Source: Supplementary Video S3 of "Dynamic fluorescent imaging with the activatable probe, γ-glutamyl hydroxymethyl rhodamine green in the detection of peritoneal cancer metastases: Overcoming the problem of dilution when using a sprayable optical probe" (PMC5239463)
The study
The authors inject human ovarian cancer cells (SHIN3-DsRed, which highly express the cell-surface enzyme γ-glutamyltranspeptidase, GGT) into the peritoneal cavity of nude mice. After 14-21 days they remove the small bowel, its mesentery and any tumour implants in one piece, spray on a fluorescent probe and film the specimen.

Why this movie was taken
It belongs to a series of unprocessed recordings, one per probe concentration (2.5, 5, 10, 20 or 100 µM), meant to mimic dilution in body fluid; this one is probably 10 µM. The probe, gGlu-HMRG, yields the green fluorescent product HMRG when cut by GGT. Green is light collected at 511-551 nm, so it can include both HMRG and tissue autofluorescence. The tumour cells' red DsRed signal was imaged separately and is not shown. Single panel, portable camera, fresh specimen on a non-fluorescent plate; one image every 30 s from 0 to 30 min. No scale bar.

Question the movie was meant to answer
How does green fluorescence in different parts of the specimen behave over time after spraying, if it changes at all?

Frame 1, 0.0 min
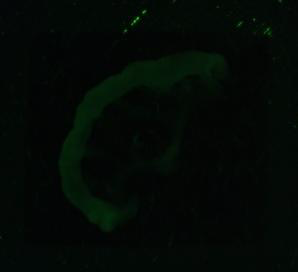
The specimen is a loop of mouse small bowel, curved around the mesentery, the thin sheet of fat and vessels that feeds it. Peritoneal ovarian cancer cells commonly seed this sheet and its border with the bowel. SHIN3 cells carry abundant GGT on their outer membrane, where it normally clips the γ-glutamyl group from extracellular glutathione, a step that helps cells recover cysteine. The probe exploits this: gGlu-HMRG is almost non-fluorescent until GGT removes its glutamyl group. The freed HMRG then fluoresces and, from other work, enters cells and collects largely in lysosomes. Signal should therefore build up with enzyme turnover, fastest where GGT is dense and probe can reach it.

At 0 min little or no cleavage is apparent. The bowel wall gives a weak, fairly even glow, probably mostly autofluorescence, since it lacks focal hot spots. Most of the mesentery is nearly dark, apart from a faint strand along its free side and a dim central spot. Either could be tumour, but fat, vessel or other tissue would fit too, and without the DsRed image I cannot tell. Implants, if present, do not yet outshine the bowel, so this frame is the baseline for judging later GGT activity.

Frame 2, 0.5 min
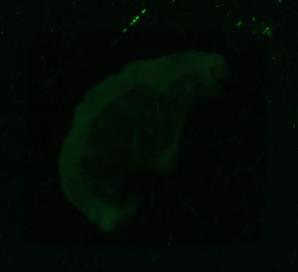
The mesentery is the first tissue to change: a faint, diffuse glow now fills the sheet between the bowel and its free edge, roughly doubling its brightness from 0 min. The bowel wall stays about as dim as before. The central spot rises only with the sheet around it and so loses contrast, and the free-edge strand does not brighten into a focus.

Such an even rise within 30 s probably reflects sprayed probe solution wetting the thin sheet, carrying weak fluorescence from uncut probe or a little free HMRG. In the companion recordings the same early step is slight at the lowest doses and far stronger at the highest, which fits light from the probe film better than autofluorescence or light spreading from the bowel. Early cleavage by GGT on tumour cells could contribute, but dense implants should make patches that gain on their surroundings, and none stand out yet. Tumour-specific GGT activity is not yet distinguishable.

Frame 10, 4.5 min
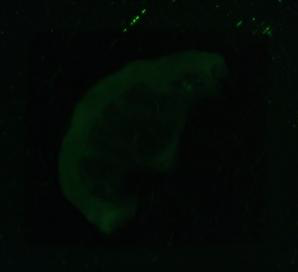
GGT-like cleavage now has its first plausible site: a small cluster of foci where the mesentery meets the bowel near one end of the loop. It barely separates from the early wetting glow at about 2.5 to 3.5 min, is clear by 4 min and grows at 4.5 min, when its largest focus already exceeds most of the bowel wall and matches the brightest stretch. The wall itself does not rise. A local signal that appears after a lag and persists fits enzyme turnover, with freed HMRG accumulating in and around GGT-rich cells until it exceeds the tissue background. The mesenteric border is a plausible seeding site, so a small SHIN3 implant is the likely source. Without DsRed, however, pooled fluid or GGT from damaged tissue at the cut end remains possible.

The rest of the mesentery has already started to lose its glow, which favours a wetting film that drains, soaks in or bleaches over widespread cleavage. The central spot fades into the sheet and the free-edge strand gains nothing, which weakens the case that either is a strongly GGT-active implant.

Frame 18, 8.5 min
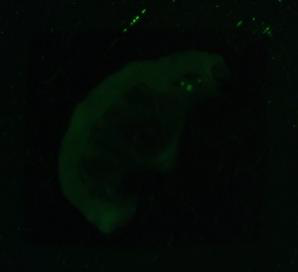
The cluster at the mesenteric border keeps generating HMRG, and now resolves into separate sites. The largest focus about doubles in brightness and outshines even the brightest stretch of bowel wall from about 5 to 5.5 min. A smaller neighbour sharpens beside it, and a third, fainter one becomes distinct nearer the cut end from about 6.5 min. This is product accumulating, not tissue growing, which takes far longer than four minutes.

The foci brighten in place without a spreading halo, so HMRG stays largely in or near the cells that make it. Retention is unlikely to be complete: cultured SHIN3 cells lost more than half their signal within 10 min once the probe was removed (PMC5503628). A steady rise here therefore implies continuing production. That makes pooled fluid less likely and favours several tiny SHIN3 deposits, still unconfirmed without DsRed. Their unequal brightness could reflect cell number, GGT density or probe access.

Most of the bowel wall stays flat. Small-intestinal epithelium is known to carry GGT, but on its luminal brush border (PMC2361831), which probe sprayed on the outer surface probably reaches poorly. The rest of the mesentery keeps fading, so the wetting film is not turning into product there.

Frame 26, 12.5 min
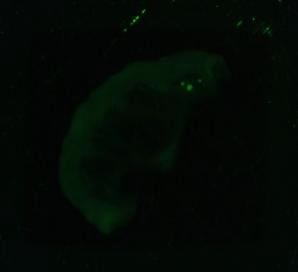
GGT at the mesenteric border is probably still cleaving probe 12 minutes after spraying. The largest focus gains by more than half since 8.5 min, at about the same pace as before, and both the neighbour and the third focus gain by about a third. None has reached a plateau, so fresh HMRG still outpaces leakage and bleaching, and the probe within reach of these cells is not yet used up. A very faint fourth speck becomes just discernible beside the third.

The foci keep their positions and sizes, which again fits product held in or near the cells that make it. Spontaneous probe breakdown should brighten wetted tissue generally, yet the bowel wall stays nearly flat and the mesentery has by now lost about half of its early glow, which points to local enzyme activity. Drying alone would not pick out these spots, although it could concentrate uncut probe and so speed cleavage where GGT is present. The free-edge strand only flickers. The growing contrast comes from the same small cluster, probably tiny SHIN3 deposits.

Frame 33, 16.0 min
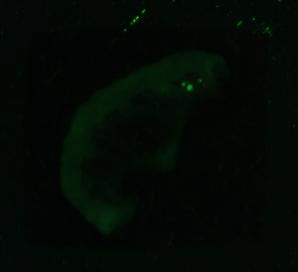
All three main deposits at the mesenteric border are still gaining HMRG at 16 min: the largest by nearly a third since 12.5 min, its neighbour by about a quarter and the one nearest the cut end by about a fifth. The pace of the largest has not dropped, so GGT there is probably still finding uncut probe. The mesentery goes on losing its early glow, and the free-edge strand does not rise.

The bowel itself moves: a shoulder on its outer curve flattens, mostly between 12.5 and 15 min, and the inner edge advances over the mesentery, so the wall shifts as a whole. Fresh intestine is known to keep contracting for a while after removal, so residual smooth-muscle activity is plausible, but passive settling, gas movement or drying could do the same. The tissue carries the neighbour slightly toward the largest deposit. During this shift, at about 14 to 15 min, a faint soft patch becomes visible on the bowel's mesenteric border a short way from the cluster. It could be a weak or deeper deposit, or simply wall brought into view. The rest of the wall hardly brightens as it moves, so tissue bunching is unlikely to explain the foci's gain.

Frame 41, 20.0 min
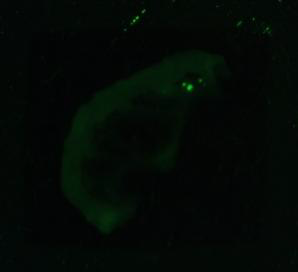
The deposits at the mesenteric border keep adding HMRG. The largest gains by more than a quarter since 16 min, as fast as at any earlier time, without a plateau. Its neighbour also gains by about a quarter, though its drift toward the largest may add some spilled light, and the deposit nearest the cut end gains by about a fifth. The faint speck beside that deposit strengthens only marginally, and the soft patch on the bowel border stays about level.

Sustained gain this late means that GGT is probably still active on these excised cells and uncut probe still reaches them, with HMRG formed faster than it is lost. The enzyme works at the outer membrane, so it needs no ongoing blood supply, only substrate in the surface fluid. Evaporation could help by concentrating uncut, weakly fluorescent probe, speeding cleavage only where GGT is present.

The mesentery has lost most of its early glow, and the free-edge strand stands out more only because the sheet beside it darkens. Most of the bowel wall is flat. The end of the loop away from the cluster has crept up slightly since the early minutes; exposed mucosa at a cut end is one possible source.

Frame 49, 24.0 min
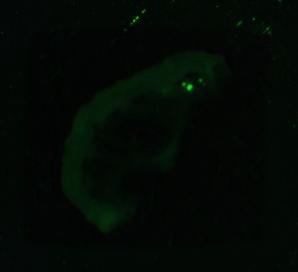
GGT in the largest deposit is still releasing HMRG at close to its earlier pace: brightness rises by about a fifth from 20 to 24 min, only slightly less in absolute terms than in the preceding four minutes. The smaller deposits behave differently. The neighbour and the one nearest the cut end still gain, by about a tenth, but at roughly half their former rate, and the faint speck creeps up.

The near-constant rise of the largest gives no sign that its probe supply is running out, even at a dose of about 10 µM. Slowing at the smaller sites could mean that local probe is thinning, or that leakage and bleaching take a larger share of what they make; brightness alone cannot separate these.

The deposits stay compact, consistent with uptake into lysosomes, which is described for HMRG (PMC4936014) but not resolvable here. The bowel's outer contour becomes slightly more uneven, compatible with weak residual contraction, drying or passive settling. The mesentery is now almost back to its darkness before wetting, the free-edge strand does not rise, and most of the bowel wall stays flat, so strong GGT-like signal remains confined to the original cluster.

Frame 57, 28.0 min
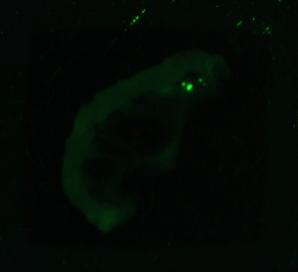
HMRG in the largest deposit still rises, by about an eighth from 24 to 28 min, but its pace now falls clearly for the first time, from about 25 min. The smaller sites do not stop: the neighbour and the deposit nearest the cut end each gain about a tenth, and the faint speck creeps up too.

If real, the slowing in the largest means that production is losing ground to leakage and bleaching, or that local probe is at last being used up. However, its core is approaching the top of the display range, and very bright deposits in the companion recordings also flatten near such levels, so the camera may be compressing a continued gain. The unsaturated smaller sites, which are still rising, show that GGT and usable probe have not run out across the cluster.

The neighbour moves very slightly away from the largest deposit and the bowel's outer contour stays a little uneven, so the tissue is still shifting, through settling, drying or weak residual contraction. The remaining mesentery and free-edge strand show no rise, and most of the bowel wall stays flat. Strong accumulation is still confined to the original cluster, probably SHIN3 but unconfirmed without DsRed.

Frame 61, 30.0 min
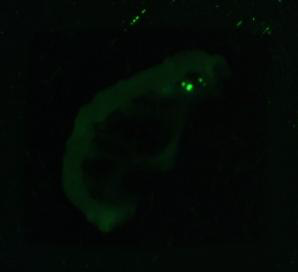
HMRG in the largest deposit nearly levels off over these last two minutes, with a gain of only about 2%. The smaller sites still edge upward, each by about 4 to 6%, a little above the flicker between neighbouring frames. The remaining mesentery, free-edge strand and most of the bowel wall do not rise.

GGT is therefore probably still cutting some probe in the cluster. In the largest deposit, formation may now roughly balance leakage and bleaching, but a core this bright may be near the camera's limit, and the continuing rise of the dimmer sites makes hidden further gain plausible. Two minutes is too short to decide.

Over the 30 minutes, strong, lasting accumulation appears only in the cluster at the mesenteric border, clear from about 4 minutes and still compact at the end. Two weak exceptions are the soft patch on the bowel border near the cluster and the slightly brighter far end of the loop. The mesentery's early glow has almost all gone. That pattern fits GGT-rich SHIN3 deposits making HMRG faster than they lose it, while most of the outer bowel surface cleaves little probe. Without DsRed, the movie shows neither that these foci are tumour nor that the dark areas are tumour-free.

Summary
GGT on the outer membrane of SHIN3 cells cuts the glutamyl group from sprayed gGlu-HMRG and frees fluorescent HMRG, which other work describes entering lysosomes (PMC4936014). At 0 min the bowel wall gives only a weak glow, probably mostly autofluorescence. By 0.5 min the mesentery about doubles in brightness, probably from wetting by the probe film, then fades steadily and is almost back to its starting level by 24-30 min. A cluster at the mesenteric border, near one end of the loop, is clear by 4 min. Its largest focus outshines even the brightest bowel by about 5-5.5 min, gains at a nearly constant pace until about 25 min, then slows and nearly levels off, perhaps partly at the camera's limit. Two smaller neighbours gain less, slow from about 20 min, but still creep up at 30 min; a fourth speck stays faint. All remain compact, which fits GGT-rich deposits making HMRG faster than they lose it. The bowel wall shifts toward the mesentery, mostly between 12.5 and 15 min, and does not move back; contraction, settling or drying could cause this.

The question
Green fluorescence behaves differently by site. It rises strongly and lastingly only in the cluster at the mesenteric border: barely above the tissue at 4.5 min, bright at 16 min, brighter at 24 min and highest at 30 min, with the steepest gain in the largest focus. Most of the bowel wall shows no sustained rise, although its end away from the cluster brightens slightly, and a faint soft patch appears on its mesenteric border near the cluster at about 14-15 min. The mesentery brightens diffusely at once, then fades; the central spot disappears into it and the free-edge strand gains nothing lasting. The movie answers clearly how the signal changes over time, but only partly what it means. Without DsRed, the foci are probable, not proven, tumour, and this specimen alone cannot show how concentration matters.

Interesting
1. The mesenteric haze peaks within 30 s and has lost about half its rise by 12 min. In the companion recordings the early haze is slight at the lowest doses and much the strongest at the highest, and it also fades. It is probably light from the probe film, which then soaks in, drains, is used up or bleaches. I am fairly confident of the film, not of how it fades. Test: spray buffer containing an inert far-red dye, or keep the specimen humid, and compare.

2. The largest deposit brightens almost linearly for about 20 min, while its neighbours slow earlier. Substrate may stay plentiful at the largest, with loss or local probe shortage mattering more at small sites. The difference is clear; its cause is not. Test: image DsRed, stain sections for GGT and cell number, respray to see which sites resume, and shorten the exposure to rule out camera saturation.

3. The foci stay compact although cultured SHIN3 cells lose more than half their HMRG signal within 10 min of probe removal (PMC5503628), so the lasting signal probably needs continued cleavage. Most of the outer bowel stays quiet although intestinal epithelium carries GGT on its luminal brush border (PMC2361831), so the serosal side may shield it. I am moderately confident. Test: rinse off the probe or add a GGT inhibitor midway and see whether the foci fade; apply probe to opened bowel with and without the inhibitor.

